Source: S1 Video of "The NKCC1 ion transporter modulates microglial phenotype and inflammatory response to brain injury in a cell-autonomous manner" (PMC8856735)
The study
The authors ask what the ion transporter NKCC1 does in microglia, the main inflammatory cells of the brain, using the NKCC1 blocker bumetanide and mice lacking NKCC1 in microglia.

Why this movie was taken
To compare microglial processes before and after a focal laser injury, with and without bumetanide. In vivo two-photon imaging through a cranial window over the cortex of fentanyl-anaesthetised Cx3CR1+/GFP reporter mice; microglia are green (GFP). Left: control. Right: after bumetanide was injected into the cisterna magna; in this protocol the bumetanide recording is made in the same animal as the control, in a different, undisturbed cortical region. Each side has a baseline part and then a lesion part, as labelled in the frames. The lesion is made with a 1,040 nm laser (300 mW, 1 s). The white circle marks the analysed region centred on the lesion; its outer perimeter corresponds to the lesion site. Stacks of 8 planes, 3 µm apart, 100 to 125 µm below the pial surface, were taken every minute; the printed clock runs from 00:00 to 75:00 (read as min:s). Scale bar 50 µm.

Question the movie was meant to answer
How do microglial processes behave before and after a focal laser lesion, and does this differ between control and bumetanide?

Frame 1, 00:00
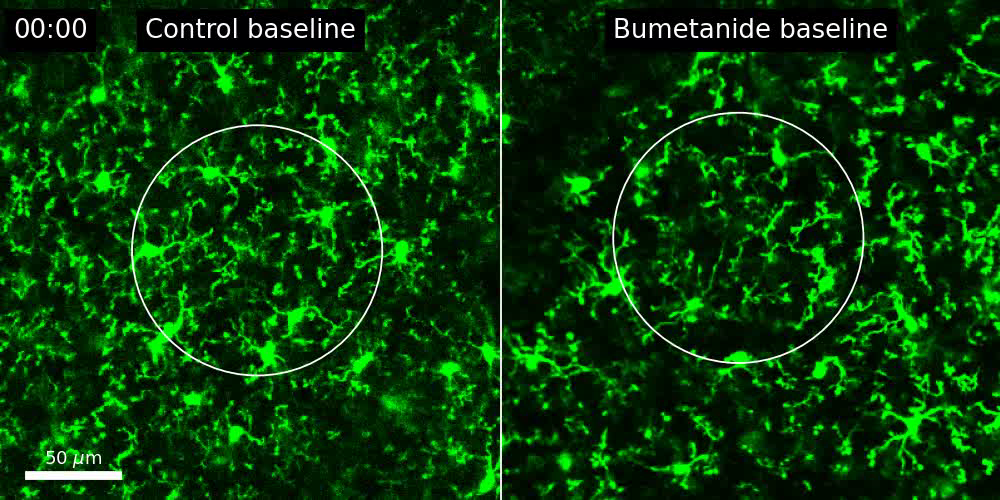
Microglia, the resident immune cells of the brain, tile this patch of upper cortex, each with a small soma and branched processes covering its own territory. The Cx3cr1-driven GFP fills their cytoplasm, so the frame shows microglial shape, while the neurons, astrocytes and vessels between them stay dark. In earlier work, resting microglia keep their somata almost still while extending and retracting processes to sample the tissue. Damaged cells release ATP, which microglial P2Y12 receptors detect, and nearby processes then converge on the injury within tens of minutes. NKCC1 carries Na+, K+ and Cl- into cells, with water following, so blocking it could alter the volume and ion balance that process growth depends on. Intracisternal bumetanide can also reach NKCC1 on other brain cells, so an effect here would not by itself be microglial.

Both regions are now uninjured. Somata are spaced apart and their processes point in many directions, with none gathering at the centre of either circle, as expected without a local attractant. Many short fragments are probably branches crossing the thin imaged volume. Under bumetanide the cells remain ramified; their patchier coverage may simply reflect the different cortical region. One frame cannot show surveillance speed, so motility remains to be seen.

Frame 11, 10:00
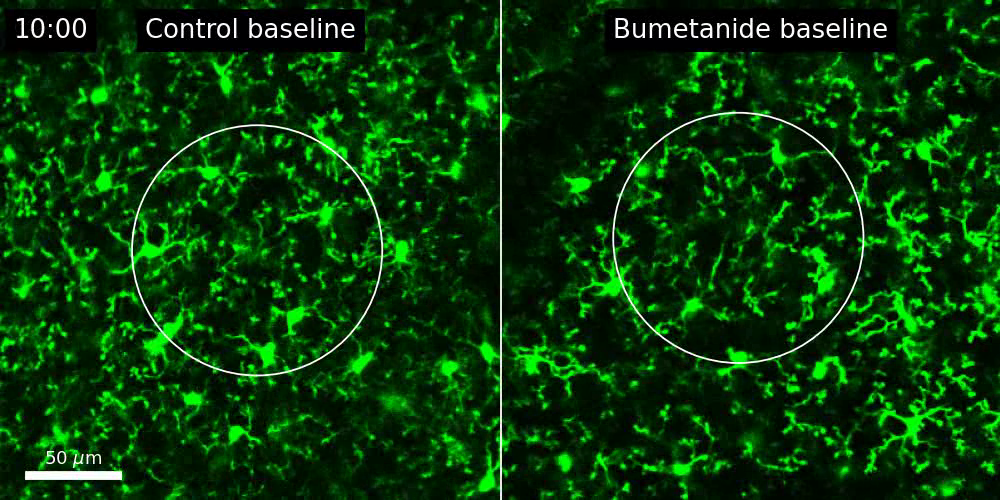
Microglia in both regions are surveying the tissue: over ten minutes they rebuild their fine branches while their somata stay in place. In control, the cell on the circle's left margin already holds one upright process beside a dark, unlabelled space and now thickens a second one opposite, so that the pair flanks what is perhaps a neuronal soma or small vessel. Under bumetanide, the cell with two long opposed processes keeps them, while side branches elsewhere lengthen, shorten or change shape. A branched process inside the circle loses much of its continuous length, through retraction or by leaving the thin imaged volume.

Gains and losses are scattered with no convergence on either centre, as expected without a local attractant. This remodelling is probably driven by actin turnover at the tips; in other work surveillance also depends on the microglial K+ channel THIK-1, whereas growth toward damage depends on P2Y12 instead (PMC5783715), so ion balance plausibly matters for one more than the other. Bumetanide has not abolished motility here, but a modest change in speed could not be judged by eye across two different regions.

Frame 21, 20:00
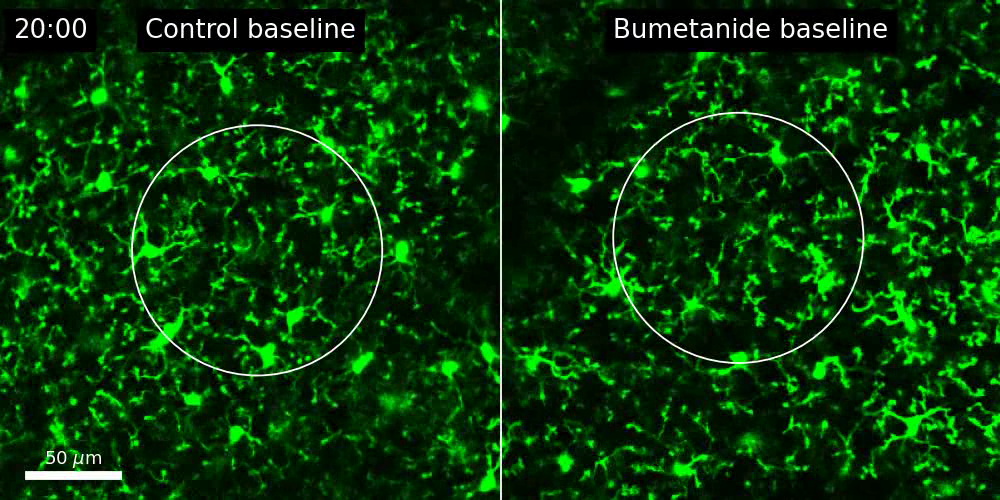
Microglia on both sides are still surveying: over another ten minutes they replace fine branches while their somata hold position. In control, the cell on the circle's left margin thins the process it had just thickened beside the dark space, while its older upright process opposite stays unchanged. One of its two contacts is therefore short-lived and the other persists, so a lasting enclosure is not forming.

Under bumetanide, gains and losses run side by side. An elongated process inside the circle thickens, then shortens and is largely gone, while just outside the right margin another becomes longer and more continuous. The cell on the left margin gains short radiating branches, and a neighbour to the lower right replaces long looping processes with a more compact, stubby arbor. Local actin assembly and disassembly probably drive these opposite changes within minutes, although small depth shifts could add to them.

Neither centre attracts processes. Across these baseline minutes about 40% of the bright microglial area has moved elsewhere after ten minutes on both sides, so surveillance continues at a broadly similar pace with bumetanide present. One pair of unlike regions still cannot exclude a modest effect.

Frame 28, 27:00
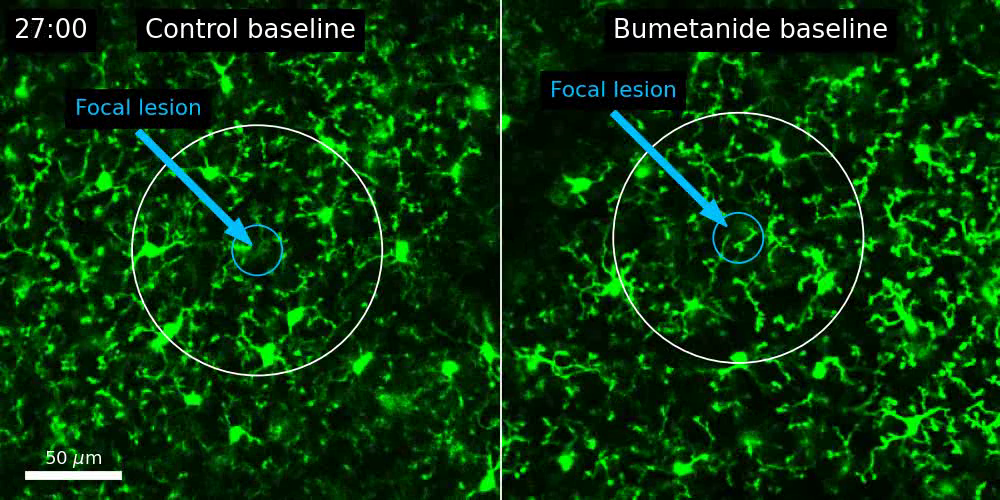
Microglia in both regions continue surveillance with no directed response: their somata and main processes stay in place while fine branches make small, scattered adjustments. In control, the cell on the circle's left margin keeps its stout processes beside the dark space, and only their thin endings differ noticeably.

The small ring now identifies the intended injury site, but both recordings are still labelled baseline. The absence of convergence therefore says nothing yet about bumetanide's effect on injury sensing; most likely no injury signal has been released.

Both targets already hold microglial processes. In control, a bright, compact segment sits at the ring's left edge beside fainter fine branches and a diffuse glow; under bumetanide, a thin V-shaped process lies across the ring. The two contain similar amounts of signal, and both are there by surveillance or chance, so neither must later be counted as recruited. After injury, the informative signs will be processes turning and extending inward from several surrounding cells, and how quickly they arrive.

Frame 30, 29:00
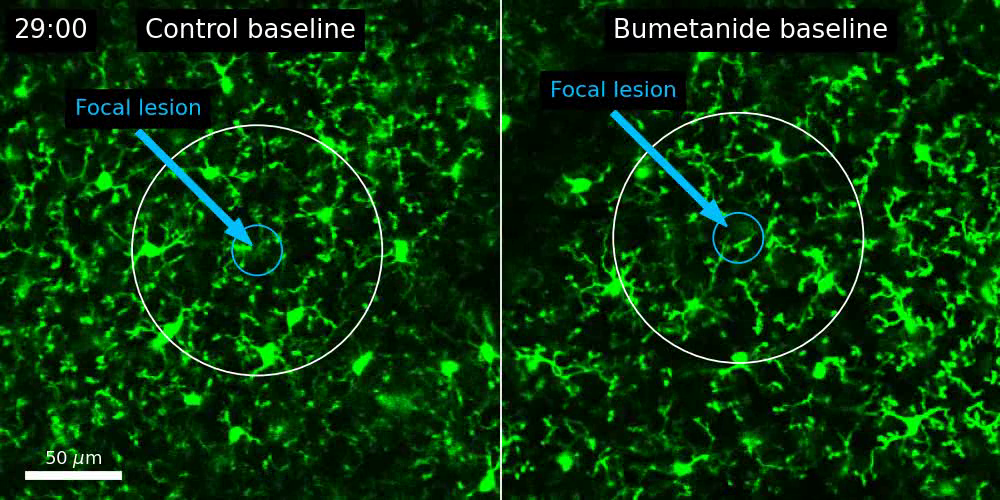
Microglia in both regions are still in undirected surveillance: over these two minutes their somata and thick primary processes keep their positions, and only fine endings change. Under bumetanide, the large ramified cells beyond the circle's right margin keep nearly the same arbors, which fits a stable main scaffold with turnover concentrated at the tips.

The clearest local change is at the bumetanide target, where the V-shaped process loses its upper arm. That arm had been thinning slowly for several minutes and now fades faster, leaving a shorter, simpler segment. The arbor just beside it changes shape without losing much overall, so the loss is local and not a dimming of the whole area. The arm is probably retracting by local actin disassembly, or slipping partly out of the imaged depth. Microglial signal at this target is therefore itself fluctuating before injury, so its starting level should be taken from several baseline frames.

Neither target draws processes inward, and both sides are still labelled baseline, so injury sensing remains untested.

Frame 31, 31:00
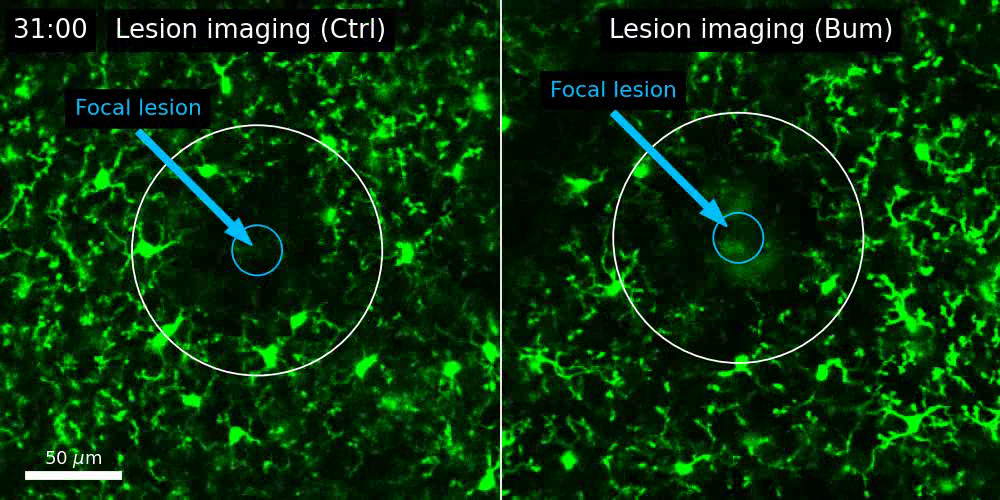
The laser has now injured both regions, and microglia near each target have abruptly lost visible structure. In control, the fine processes around the target are largely gone. Under bumetanide, the branched target process has disappeared, the ramified cells above and to the lower left have faded to remnants, and the soma to the lower right persists with a reduced arbor. Cells beyond both circles keep their arbors, so the damage is local.

This sudden, zone-wide loss is unlike the scattered turnover of surveillance. It probably combines membrane rupture with GFP leakage, GFP bleaching and displacement out of the imaged depth. Several control somata sit slightly farther from the target, suggesting early tissue swelling. The hazy glow at the bumetanide target has no process shape, so it is probably leaked GFP or autofluorescent damaged tissue, not recruitment.

Dying cells are probably releasing ATP, but no convergence is visible yet. The lesions look different, so response comparisons must allow for unequal injury.

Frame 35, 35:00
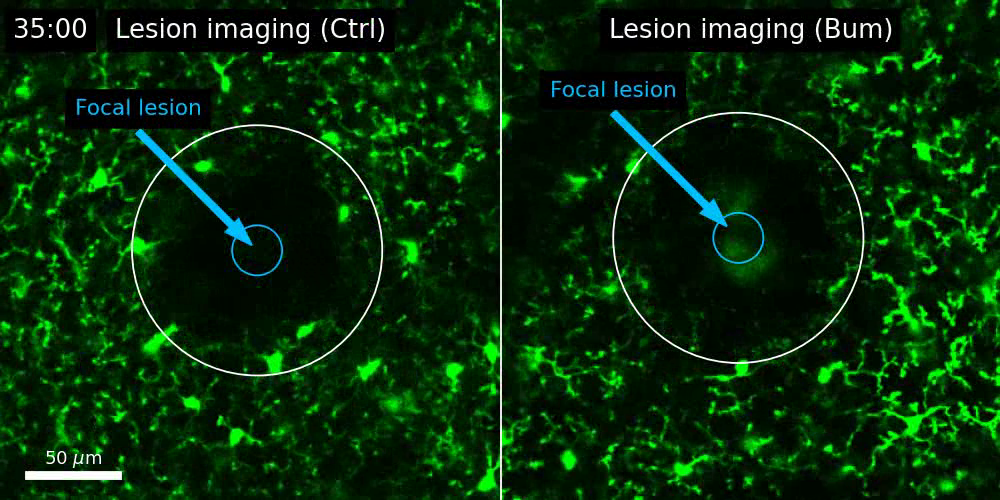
Injured tissue on both sides is pushing outward, and microglia around each lesion are being carried with it; no processes have yet converged. In control, somata on opposite sides of the target shift away from it minute by minute, the right-hand cell by roughly 7 µm, while distant cells hardly move. Such coordinated radial movement fits passive displacement better than migration. Swelling of damaged cells and fluid entering from leaky vessels are probable drivers, though a laser-induced bubble could contribute.

The microglia-poor zone widens as fine branches inside the circle disappear, and the left-margin control cell loses most of its inward process. Under bumetanide, margin somata also shift outward, the lower-left arbor fades further, and the lower-right soma dwindles to a remnant. Compression, depth shifts or continuing cell damage could explain these losses.

Expansion with bumetanide present suggests that NKCC1 is not its sole driver. It also means inward process growth must be judged against outward tissue movement.

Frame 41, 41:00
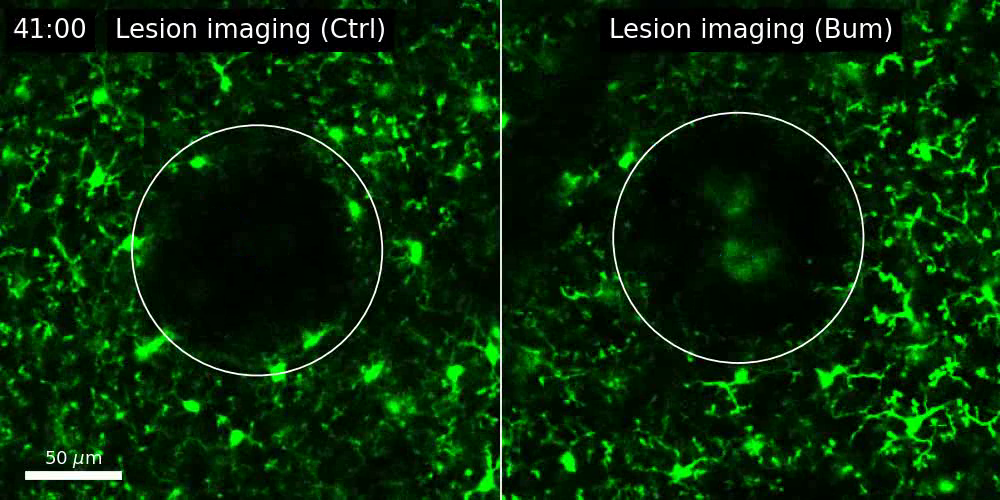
Tissue around both lesions is still expanding, but more slowly: the control cells nearest the lesion move outward by up to about 6 µm in six minutes, mostly before 39 minutes, while cells just beyond move 1–2 µm and distant ones stay put. This gradient means the tissue between is being compressed, which fits passive displacement by continuing swelling. Under bumetanide, rim somata shift outward by a similar 4–5 µm, so this movement shows no sign of being reduced by the blocker.

Microglia have not converged on either injury. The control margin cells carry only a faint fringe on the lesion side, perhaps early fine processes, and the core stays empty. The space cleared of processes is wider under bumetanide, reaching roughly 56 µm from the centre against 48 µm in control, so its processes would start from farther out. There, a thin process reaches a short way inside the right margin and the cell at the lower margin shows a clearer arbor, mostly directed outward. Regrowth or a depth shift could explain both.

The haze at the bumetanide target brightens slightly and sharpens into two patches without connecting to any surrounding arbor, so it is probably damaged-tissue fluorescence or leaked GFP, and would inflate any intensity-based measure of recruitment.

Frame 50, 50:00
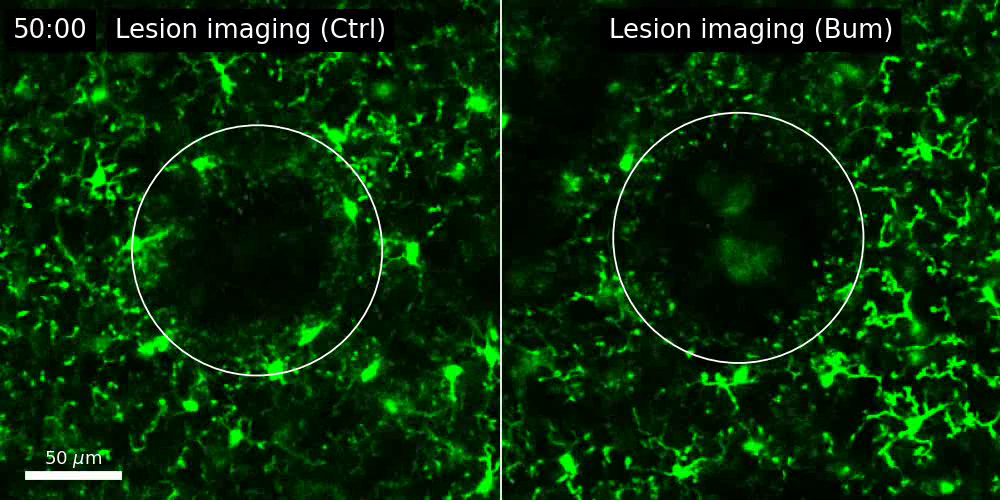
Microglia around both lesions have now begun the directed response: they send fine processes into the emptied tissue while their somata stay at the rim. In control, the left-margin cell extends a brightening process and a fan of fine branches toward the core. From about 44 to 45 minutes, similar fringes thicken along the right, lower and upper rims, supporting the earlier suspicion of early fine processes. Several margin somata drift 2–3 µm inward, so the outward swelling has stopped and slightly reversed; this is too small to explain a front that has advanced about 10 µm.

Under bumetanide, small bright puncta gather inside much of the rim from about the same time, 43 to 45 minutes, densest at the lower right, and their front also advances about 10 µm. They are probably swollen process tips, whose thin shafts are too faint or out of plane. In other work P2Y12 and actin remodelling are both required for this kind of recruitment (PMC7769883), so ATP/ADP probably steers actin growth here too.

NKCC1 blockade has therefore prevented neither injury sensing nor a prompt start. The bumetanide front is farther from the centre, about 45 µm against 38 µm, much as expected from its wider cleared zone. Both cores remain unreached, and the central haze persists, still unconnected to the advancing processes.

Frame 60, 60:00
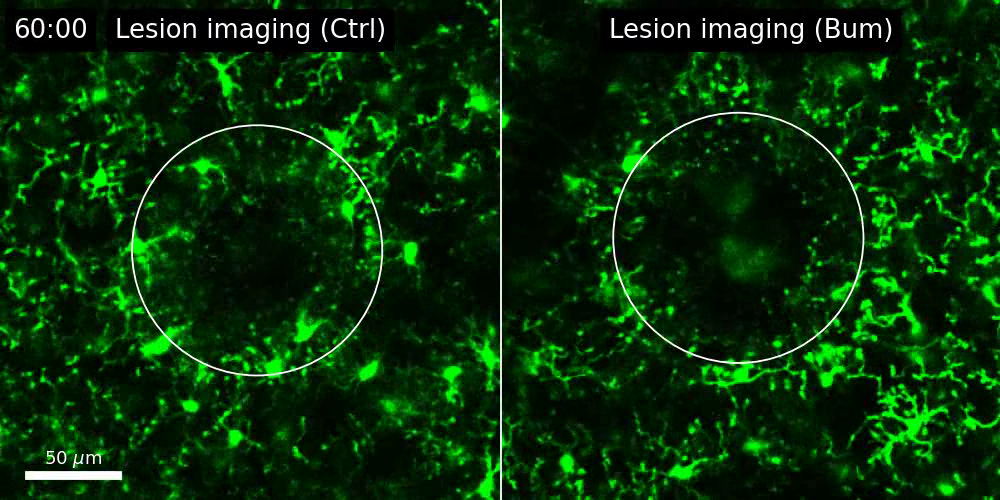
Microglia on both sides keep advancing their processes into the injured tissue while their somata remain at the rim, so the response is still process outgrowth, not cell migration. In control, the dense fringes spread inward and become less sharply bounded. Faint puncta now reach to roughly 25 µm from the centre, leaving the innermost tissue almost empty, and the left-margin cell's leading process stands out as a longer, more distinct branch.

Under bumetanide, puncta inside the upper, right and lower-right rims shift gradually deeper, by about 10 µm. This steady inward drift supports reading them as process tips and argues against static debris. The front remains sparser and more broken than in control, and the central haze stays unconnected. The bumetanide front moves at roughly 1 µm per minute, close to control, so its lag so far owes much to the wider cleared zone it started from; slower growth by a small amount cannot be excluded.

The large ramified cell farther to the lower right is also responding: branches on its lesion-facing half and lower-left flank multiply while its far side grows no denser. Its soma stays put, so it is redistributing its arbor toward the injury from more than 100 µm away, probably along a weak attractant gradient.

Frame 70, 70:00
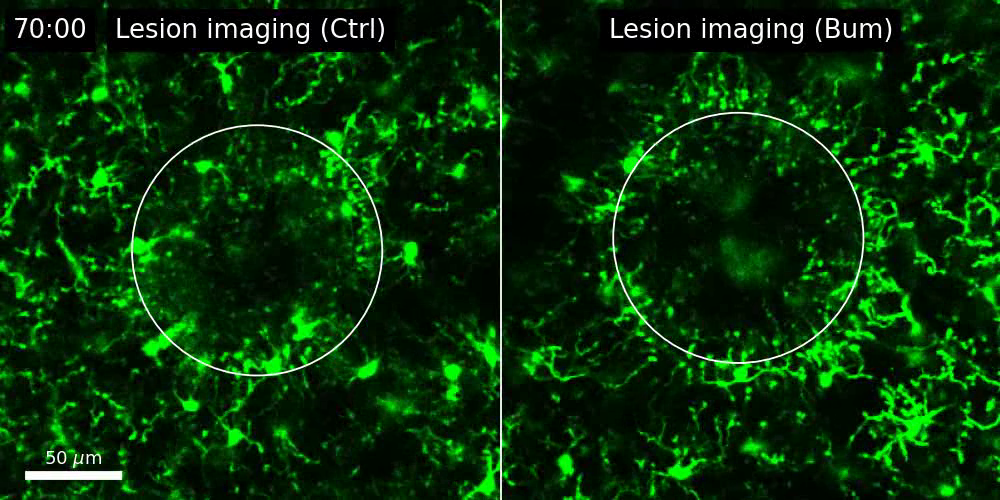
Microglia under bumetanide are now committing more of their arbors to the injury, yet their front has almost stopped. Above the lesion and just outside its right margin, tangled branches gradually become rows of roughly parallel processes pointing inward, many ending in bulbs. Visible shafts behind these bulbs strengthen the earlier reading of puncta as swollen process tips, which also thicken and spread toward laser injuries in other work (PMC4424843). The fringe thickens along the lower rim too, but the deepest puncta inside the right rim gain only about 2 µm, so recruitment from behind outpaces advance of the front. Just outside the circle, process signal has risen to about 1.3 times its pre-injury level.

In control, that same outer zone is thinning slightly while processes fill in further inside, most clearly inside the upper right rim. Puncta persist across much of the former void, while the very centre stays sparse. Somata on both sides hold position.

Purinergic guidance of actin growth probably continues, so bumetanide has not blocked orientation toward damage. Because both fronts set off together and first advanced at similar speeds, a delayed start is an unlikely reason for the emptier bumetanide core. Halted tips, a local tissue barrier or fewer surviving cells near that lesion fit better.

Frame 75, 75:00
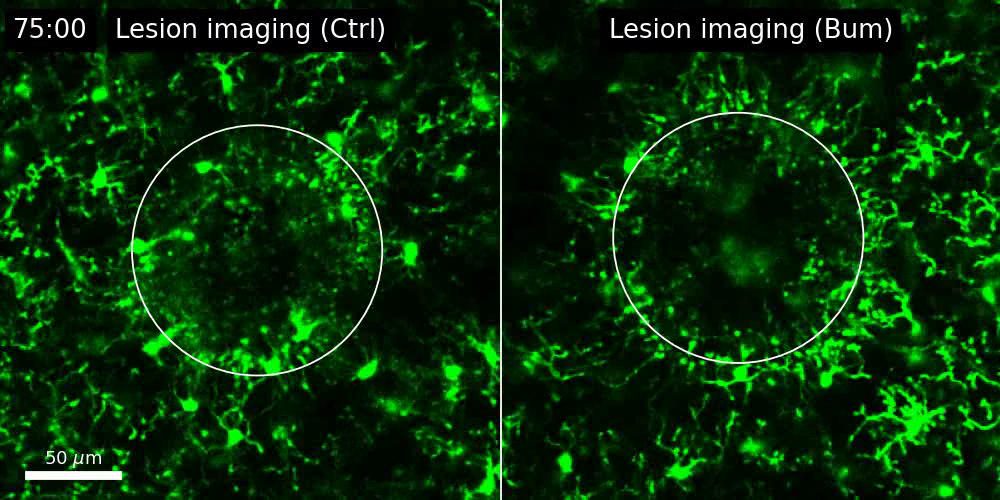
Microglia in control are still pushing fine processes toward the centre about 45 minutes after injury, while under bumetanide the front stays stalled roughly 33 µm away. In control, the left-margin cell keeps its leading process, and a cluster of bright puncta builds up just above and left of the centre. Signal in the innermost tissue creeps up by about a tenth, so the densest fringe has largely settled but its leading tips have not reached a plateau.

Under bumetanide, beside the upper-left rim soma a fan of fine processes becomes distinct inside the lesion by about 73 minutes, and branches above the lesion form longer parallel strands. Bulb-tipped processes persist along the lower rim, but the cluster inside the right rim barely moves. Local differences in the attractant gradient, tissue obstruction or cell health could explain this. In mice lacking P2Y12, processes also paused about 40 µm from a laser injury, but with wider, less bulbous tips (PMC7769883). The bulbs here therefore do not suggest a full loss of P2Y12 signalling.

Bumetanide has abolished neither surveillance nor injury-directed outgrowth. Its response ends sparser in the core because the late advance fails while processes gather at the rim, but unequal lesions and different regions prevent this pair alone from assigning that difference to NKCC1.

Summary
Microglia survey the cortex by rebuilding fine branches while their somata stay put, then redirect growth when tissue is damaged. From 00:00 to 29:00, both regions showed scattered gains and losses of branches, with no convergence. By 31:00 the laser had abruptly removed microglial structure around each target, probably through membrane rupture, GFP loss and bleaching. Until about 41:00, rim somata were carried outward by similar distances on both sides, probably by tissue swelling. The cleared zone was wider under bumetanide (edge about 56 µm from the centre, against 48 µm).

From 43:00 to 45:00, processes on both sides began to grow inward while somata remained at the rim. ATP/ADP acting on P2Y12, with actin growth behind it, is the probable mechanism from other work (PMC7769883). Until 60:00 both fronts advanced roughly 1 µm per minute, to about 25 µm from the centre in control and 35 µm under bumetanide. Afterwards control tips kept filling the inner tissue, still slowly at 75:00. The bumetanide front stalled near 33 µm, while parallel, bulb-tipped processes accumulated around the rim.

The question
The movie answers this partly. Before injury, microglia survey without direction on both sides (00:00–29:00), and about 40% of the bright microglial area is replaced in ten minutes on each, so bumetanide does not abolish motility; a modest effect cannot be excluded. After injury, processes set off at about the same time (43:00–45:00) and orient toward the lesion on both sides, so blockade prevents neither sensing nor directed outgrowth. The early lag under bumetanide owes much to its wider cleared zone. The clearer difference is late: from about 60:00 to 75:00 control tips continue inward, whereas bumetanide processes stop about 33 µm short and gather at the rim. That fits impaired late advance better than a delayed start. However, this is one pair from different regions, recorded separately, with unequal lesions and local cell loss, and bumetanide also reaches other cells.

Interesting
1. Tissue around both lesions expands before processes invade, and inward growth starts only as the expansion stops. Swelling might delay or obstruct outgrowth. The displacement and timing are clear; the cause and any effect are uncertain. Test: track vessels or neurons and extracellular space with a second dye, and vary lesion size.

2. Under bumetanide, tips nearly stall from about 60:00 while branches behind them become parallel and accumulate. Orientation and advance may therefore be separable, perhaps through tip volume control or a tissue barrier. In mice lacking P2Y12, processes also paused about 40 µm from a laser injury, but with less bulbous tips (PMC7769883). The stall is clear at this lesion; its link to NKCC1 is speculative. Test: track single tips in several matched lesions, in NKCC1-deficient microglia and controls, with an actin reporter.

3. The large cell outside the lower-right bumetanide rim, more than 100 µm from the centre, multiplies branches on its lesion-facing half between about 41:00 and 70:00 while its far half grows no denser. It probably senses a weak, shallow signal and rearranges its arbor without moving its soma. The bias is clear, but it is one cell and depth shift may contribute. Test: image deeper stacks in bumetanide-treated animals with and without lesions, and add an ATP sensor.

